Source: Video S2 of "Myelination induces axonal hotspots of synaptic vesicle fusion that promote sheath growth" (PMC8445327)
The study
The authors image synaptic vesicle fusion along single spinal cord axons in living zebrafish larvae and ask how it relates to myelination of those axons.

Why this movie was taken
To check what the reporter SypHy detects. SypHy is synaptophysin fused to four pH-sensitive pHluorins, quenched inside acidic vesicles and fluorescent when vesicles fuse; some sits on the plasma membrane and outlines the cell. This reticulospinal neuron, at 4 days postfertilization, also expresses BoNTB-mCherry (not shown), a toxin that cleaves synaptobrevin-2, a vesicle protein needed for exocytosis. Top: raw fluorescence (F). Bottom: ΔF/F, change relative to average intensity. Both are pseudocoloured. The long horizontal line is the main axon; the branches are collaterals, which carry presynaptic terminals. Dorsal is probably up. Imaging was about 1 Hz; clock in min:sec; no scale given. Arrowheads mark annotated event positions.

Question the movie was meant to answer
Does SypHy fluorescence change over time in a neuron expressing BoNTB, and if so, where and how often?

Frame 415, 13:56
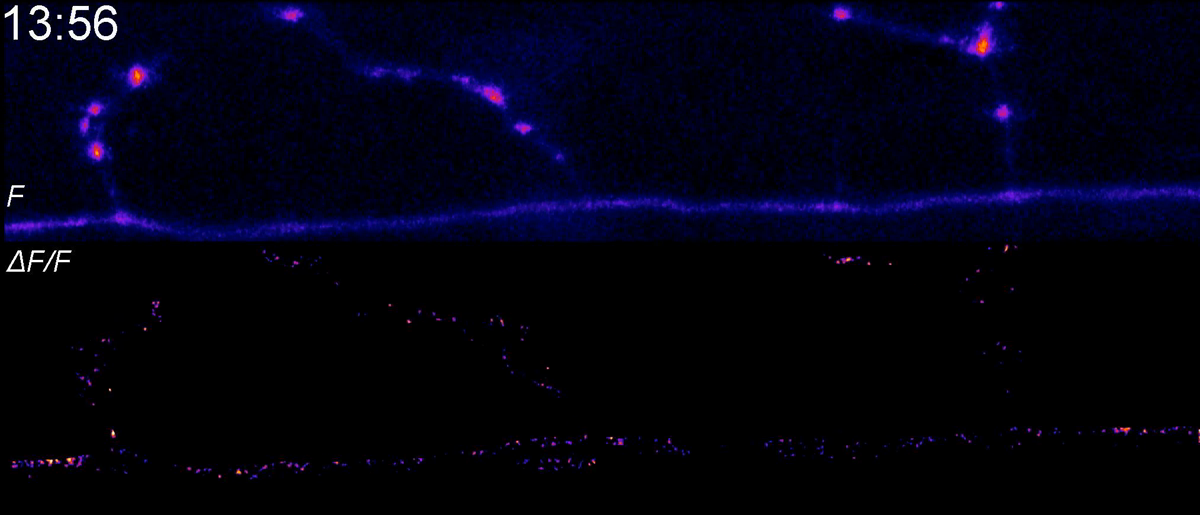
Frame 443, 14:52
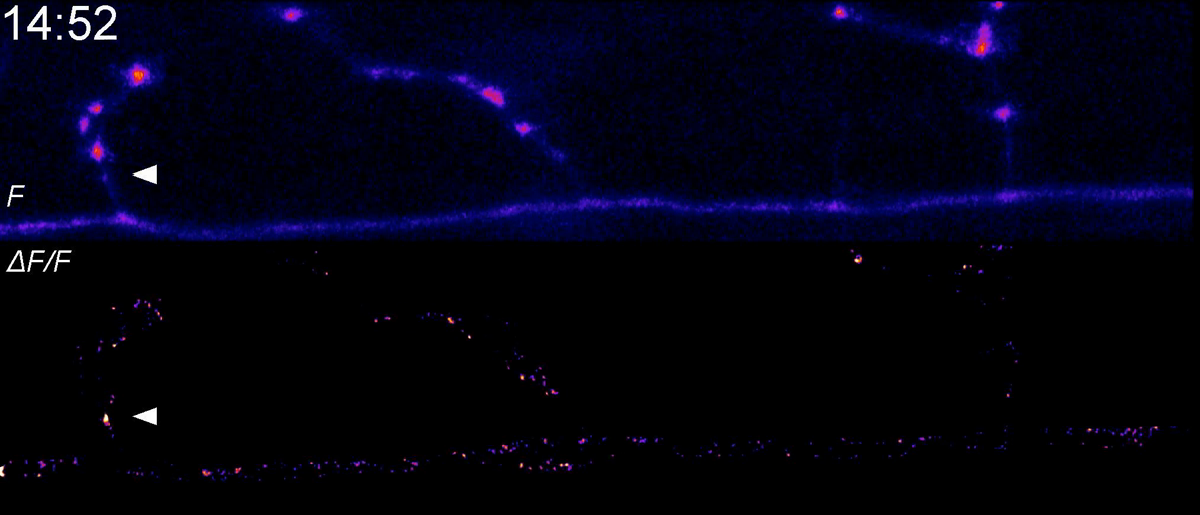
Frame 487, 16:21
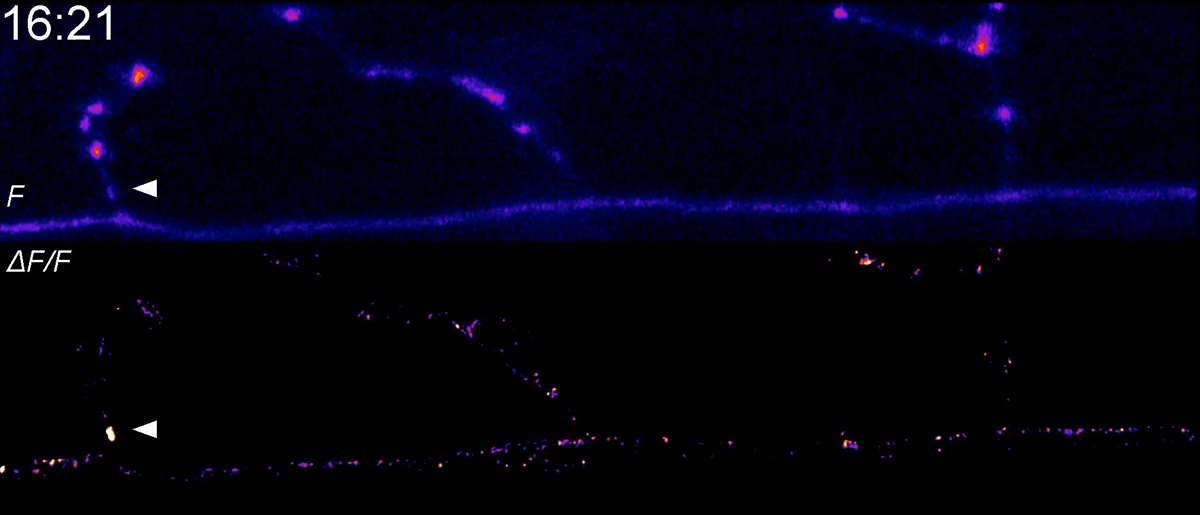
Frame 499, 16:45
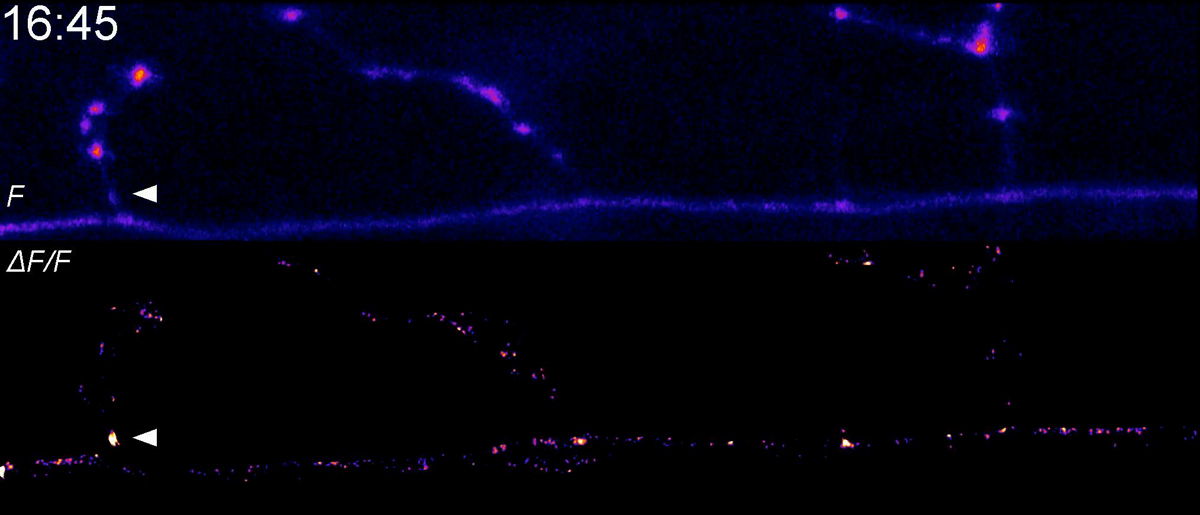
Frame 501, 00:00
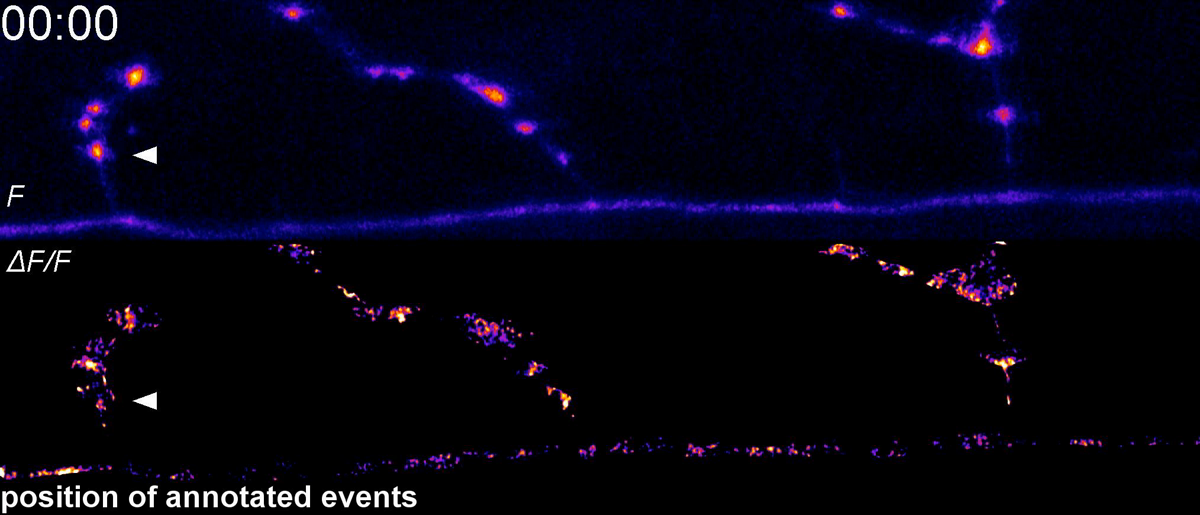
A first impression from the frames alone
The only annotated event becomes a compact SypHy punctum that travels toward the axon without requenching. Seen: a ΔF/F spot arises over a few seconds, stays compact and bright for about two and a half minutes, and moves in steps toward the branch point. A matching raw punctum moves with it, the bouton above stays put, and the arrowhead follows it. Established: vesicular SypHy normally dims as retrieved membrane reacidifies, and BoNT/B leaves transport machinery intact. Inference: the cell may be carrying a poorly acidified organelle out of the bouton (an endosome, bulk-retrieved membrane or defective carrier). If so, the one event scored despite the toxin may be trafficking, not fusion, and true fusion may be even rarer than one. A toxin-resistant fusion followed by uptake into a non-acidifying endosome is the main alternative.

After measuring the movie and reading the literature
Toxin-resistant glowing spot travels from synapse toward axon
In a zebrafish neuron whose vesicle release is blocked by a toxin, the one marked glowing event is a spot that slides from a synaptic swelling toward the main axon and stays bright to the end of the film, an example of the moving, toxin-insensitive events that the authors already counted and suggested were trafficking or other vesicle populations.

What cannot be tested comes first: nothing in this film reports pH, surface exposure or organelle identity, so 'a poorly acidified organelle' is inference from 1 event in 1 neuron.

What is seen is solid. At frame 424 a spot brightens on the lower edge of the lowest bouton of the left collateral. It separates by frame 430, waits about 90 s on the stem, then advances toward the axon from about frame 475. It covers about 40 px in about 154 s, perhaps 4-5 µm. It is visible in raw fluorescence and has not dimmed when the film stops. Single frames overlap with noise, but the continuous path does not look like noise. Bouton and branch point shift at most 1.4 px and the rest of the field at most 0.4 px. A twitch at frame 416 left a small shift and dimmer upper boutons; it precedes onset and cannot produce the travel. A second unmarked bright spot wandered on the same stem at frames 305-384.

I favour a carrier that was already visible leaving the bouton. Light just below the bouton steps up beyond all 178 null steps, yet bouton-plus-stem light does not measurably rise. The same kind of step test saw a rise at 7 of 7 control events in Video S1. But those events were picked for brightness, and beside a bright bouton the test has little power, so toxin-resistant fusion followed by unacidified uptake stays open.

The paper has already reported the class. It says a minority of events are displaced, appear insensitive to BoNT-B, suggest other vesicle populations or trafficking, and were not considered further. Figure S1E gives 7 of 12 collateral events displaced in toxin cells, 5 of them toward the axon, against 50 of 214 in controls, and the legend points this out. Dynamic SypHy puncta can travel with vglut1a-mCherry. In wild-type Video S3, arrowheads moved for 4 of the 5 events marked dynamic, whereas 0 of 7 tracked in Video S1 did, so motion does not need the toxin. My own kymographs of the Video S3 spots failed.

Whether this event entered Figure 1E is unknown. The rule keeps displacements under 10 µm when mostly static, which it may meet. If counted, true residual fusion would be still lower, in line with the authors' conclusion. The finding is accurate but is an example of something already in the paper.

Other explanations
1. Toxin-resistant fusion at the bouton edge, then movement of unacidified retrieved membrane: about 18%. For: fast local step at 424; the authors keep short-displacement events and mention kiss-and-run. Against: no total gain seen (weak); lasts longer than the per-cell means of about 50 s, though individual control events last longer (Fig 1F).
2. Surface SypHy patch or moving stem swelling: about 8%. For: surface SypHy outlines the stem. Against: compact, stop-and-go. Untested without acid quench.
3. Focus or tissue movement: about 4%. For: twitch at 416 with a lasting small shift and dimmer upper boutons. Against: the spot moves about 40 px while landmarks move <=1.4 px; images sample a z stack.
4. Display artefact: <1%; the spot is in raw fluorescence.

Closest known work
Nearest: PMC8445327 (opened; the source). Same cells, reporter, toxin, class of event, and the suggestion of trafficking. Left as new: only a measured description of this one event.
PMC7578807 (opened in passages): extrasynaptic vesicles move by about 1 µm active bouts joined by diffusion; similar stop-and-go, no toxin, not this reporter/animal as far as I read.
PMC4726273 (opened in passages): BoNT/A binding domain enters non-recycling vesicles, suggested precursors of retrograde carriers; different toxin and preparations.
PMC2908741 (opened only by keyword, no match; abstract read): mobile vesicle pool shared between terminals.
PMC5427517 (abstract only): retrograde signalling endosomes leave terminals.

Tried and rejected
Drift as cause: disfavoured by landmarks. First peak-over-baseline test: event 11.2 mean was below its null of 13.2, against my reading; it included the bleaching bouton edge, so I repeated it on the stem only, where it favours the spot. Long-window mass balance: bouton core -1950 and below+stem +1012 both lie inside their null ranges, so no proven transfer. mmc4 kymographs failed. Tracking of the earlier stem spot is unreliable after about frame 390. Searches in checks found nothing closer than the source.

